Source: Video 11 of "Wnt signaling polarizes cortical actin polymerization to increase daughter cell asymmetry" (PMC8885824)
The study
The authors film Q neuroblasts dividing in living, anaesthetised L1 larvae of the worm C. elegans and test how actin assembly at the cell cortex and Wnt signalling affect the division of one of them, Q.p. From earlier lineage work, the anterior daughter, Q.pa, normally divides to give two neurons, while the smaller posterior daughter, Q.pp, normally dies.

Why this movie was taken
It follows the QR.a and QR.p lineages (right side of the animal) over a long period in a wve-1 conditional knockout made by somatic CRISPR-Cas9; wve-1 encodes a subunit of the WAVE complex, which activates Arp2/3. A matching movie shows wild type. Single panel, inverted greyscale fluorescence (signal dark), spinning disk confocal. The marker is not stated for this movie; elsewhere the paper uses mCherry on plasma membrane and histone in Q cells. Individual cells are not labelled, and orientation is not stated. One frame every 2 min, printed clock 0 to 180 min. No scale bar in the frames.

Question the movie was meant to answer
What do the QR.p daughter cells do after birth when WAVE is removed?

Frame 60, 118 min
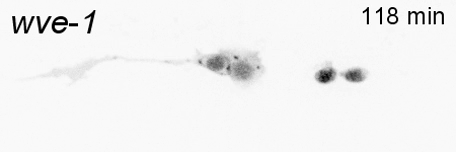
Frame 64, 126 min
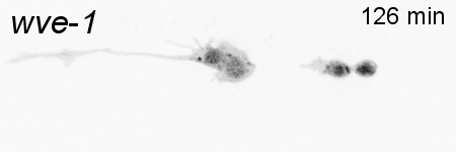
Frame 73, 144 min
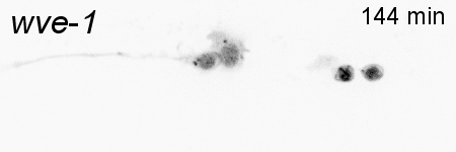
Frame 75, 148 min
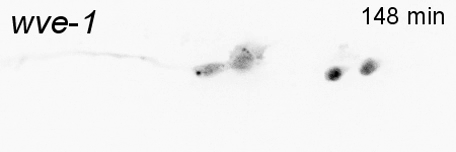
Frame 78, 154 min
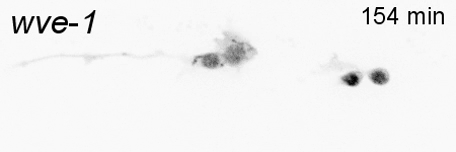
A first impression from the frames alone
QR.pp, normally fated to die, probably grows a stalked, growth-cone-like process past its neighbour. Seen: a faint lobe over the gap in front of QR.pp (112-118 min) becomes a sheet ahead of the pair (from 122 min), forks (154-160 min), and ends as a broad tip on a narrow stalk (174-180 min). It stays in place when the small QR.a daughter tilts away (138, 148, 164-168 min), a faint strand bridges to QR.pp at 164 min, and the daughter has its own separate prong below it (156, 174 min). Inference: QR.pp does more than fail to die. It makes a neurite-like process without dividing, in the order seen in probable QR.ap about 80-100 min earlier (broad front, then stalk with distal tip). Ownership is the weak point, because the strand crosses the neighbour.

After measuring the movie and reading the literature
Cell meant to die grows a nerve-like process
When the actin regulator WAVE is removed, a worm cell that normally dies stays alive and appears to grow a thin forward-pointing process with a broad tip, which the authors already report and mark with arrows in their own figure.

What cannot be settled comes first. No label or z-section separates the two rear cells, and in most frames the pixels do not say which one owns the process. The path from the sheet to QR.pp is stronger than the path to its neighbour in only 1 of 33 frames. That test is biased, since the sheet rests on the neighbour, but it gives no help.

The structure itself is real. In 31 of 31 frames from 120 to 180 min, in one animal, a faint sheet joins the rear pair at about ten background SD or more. Its tip moves from 27-51 px to 62-74 px ahead of the front cell. By eye it goes from lobe to forked sheet to a broad tip on a narrow stalk. QR.pp already has a front lobe at 68-82 min, when it stands alone.

The evidence for QR.pp as owner is limited but specific. A lobe or bridge joins it more than 10 px clear of the neighbour at 116, 148 and 150 min, well above a mirrored control; continuous bridges pass that control in 4 of 31 sheet frames. Vertical movement follows QR.pp better from 136 min (difference in r 0.29, 95% 0.03 to 0.56), but not over the whole period from 120 min (0.08, -0.24 to 0.36). The neighbour seems to have separate prongs below the sheet.

In the single wild-type animal QR.pp reaches forward only 4-16 px in 22 of 22 measurable frames, then disappears at about 146-160 min. One mutant against one control cannot show cause; that rests on the paper's counts.

The paper already reports it: Q.pp cells escape death and extend "a long dendrite-like process (four out of six examined Q.pp cells)", citing this video. Fig. 2e appears to show this animal with QR.pp labelled and "neurite outgrowth" arrows at 120 and 204 min. Adult neuron counts and related panels agree. Comparable survival is known for other genes.

So the finding is right in the main, about 78% likely as to owner, and not new. The small remainder is that the neighbour, presumed QR.aa, is also intact at 180 min in this animal, whereas it is largely gone by about 126 min in wild type. The passages read do not comment on it. That is one animal, with identity by position, and is worth only a recount of the authors' other recordings.

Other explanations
1) The process belongs to the small QR.a daughter (presumed QR.aa), about 14%. For: the sheet lies against it in most frames (path stronger to it in 32 of 33, a biased test), and it seems to have forward prongs of its own at 104-108, 140, 146, 156 and 162 min. Against: bridge to QR.pp clear of it at 116, 148 and 150 min; its prong is separate below the sheet at 146, 156 and 162 min.
2) Both cells contribute, about 6%. For: prongs in the same place. Against: distinct where resolved.
3) An unrelated cell, or noise/artefact, about 2%. Against: marker is Q-lineage; QR.ap and QR.pa are accounted for; signal is about 10 background SD or more in 31 of 31 frames.
4) A question of kind rather than owner: a passing migratory lamella, not a neurite. Not excluded by 180 min; Fig. 2e shows a longer stalked process at 204 min, which counts against it.

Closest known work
PMC8885824 (source paper, opened): same genotype, cell, process and conclusion, apparently the same animal. Nothing is left as new in the main claim. Left over are only details: the lobe at 68-82 min, the overlap with the neighbour, and that neighbour's persistence.
PMC11125515 (opened by passages): nmy-2, toe-2 and pig-1 mutants; its schemes include Q.pp failing to die and taking an SDQ or A/PVM fate without dividing, and Q.aa surviving as an extra A/PQR. Same kind of outcome, different genes, scored by neuron counts.
pig-1 work (ref. 14 of the source paper) known only through that paper's text; not opened.
PMC10515839 (abstract only, not opened): "undead" neurons when cell death is blocked.

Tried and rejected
Path-strength comparison: against QR.pp in 32 of 33 frames; kept in the report, but judged biased because the sheet rests on the neighbour. Bridge-versus-mirror test: passes with continuity in only 4 of 31 sheet frames. Movement test: favours QR.pp from 136 min, null from 120 min; the later start was chosen by eye, so it is weak. Horizontal movement: uninformative. Connected reach in the mutant runs through the neighbour, so it does not test ownership. Sheet areas at 102-118 min mix in the neighbour's prongs. Identity swap of the rear pair: order is kept through the blurred frames and the front cell is the brighter one before and after; judged unlikely, not excluded by a label.
Cannot be run: single-cell labelling, z-tracing, later stages, more wve-1 animals.

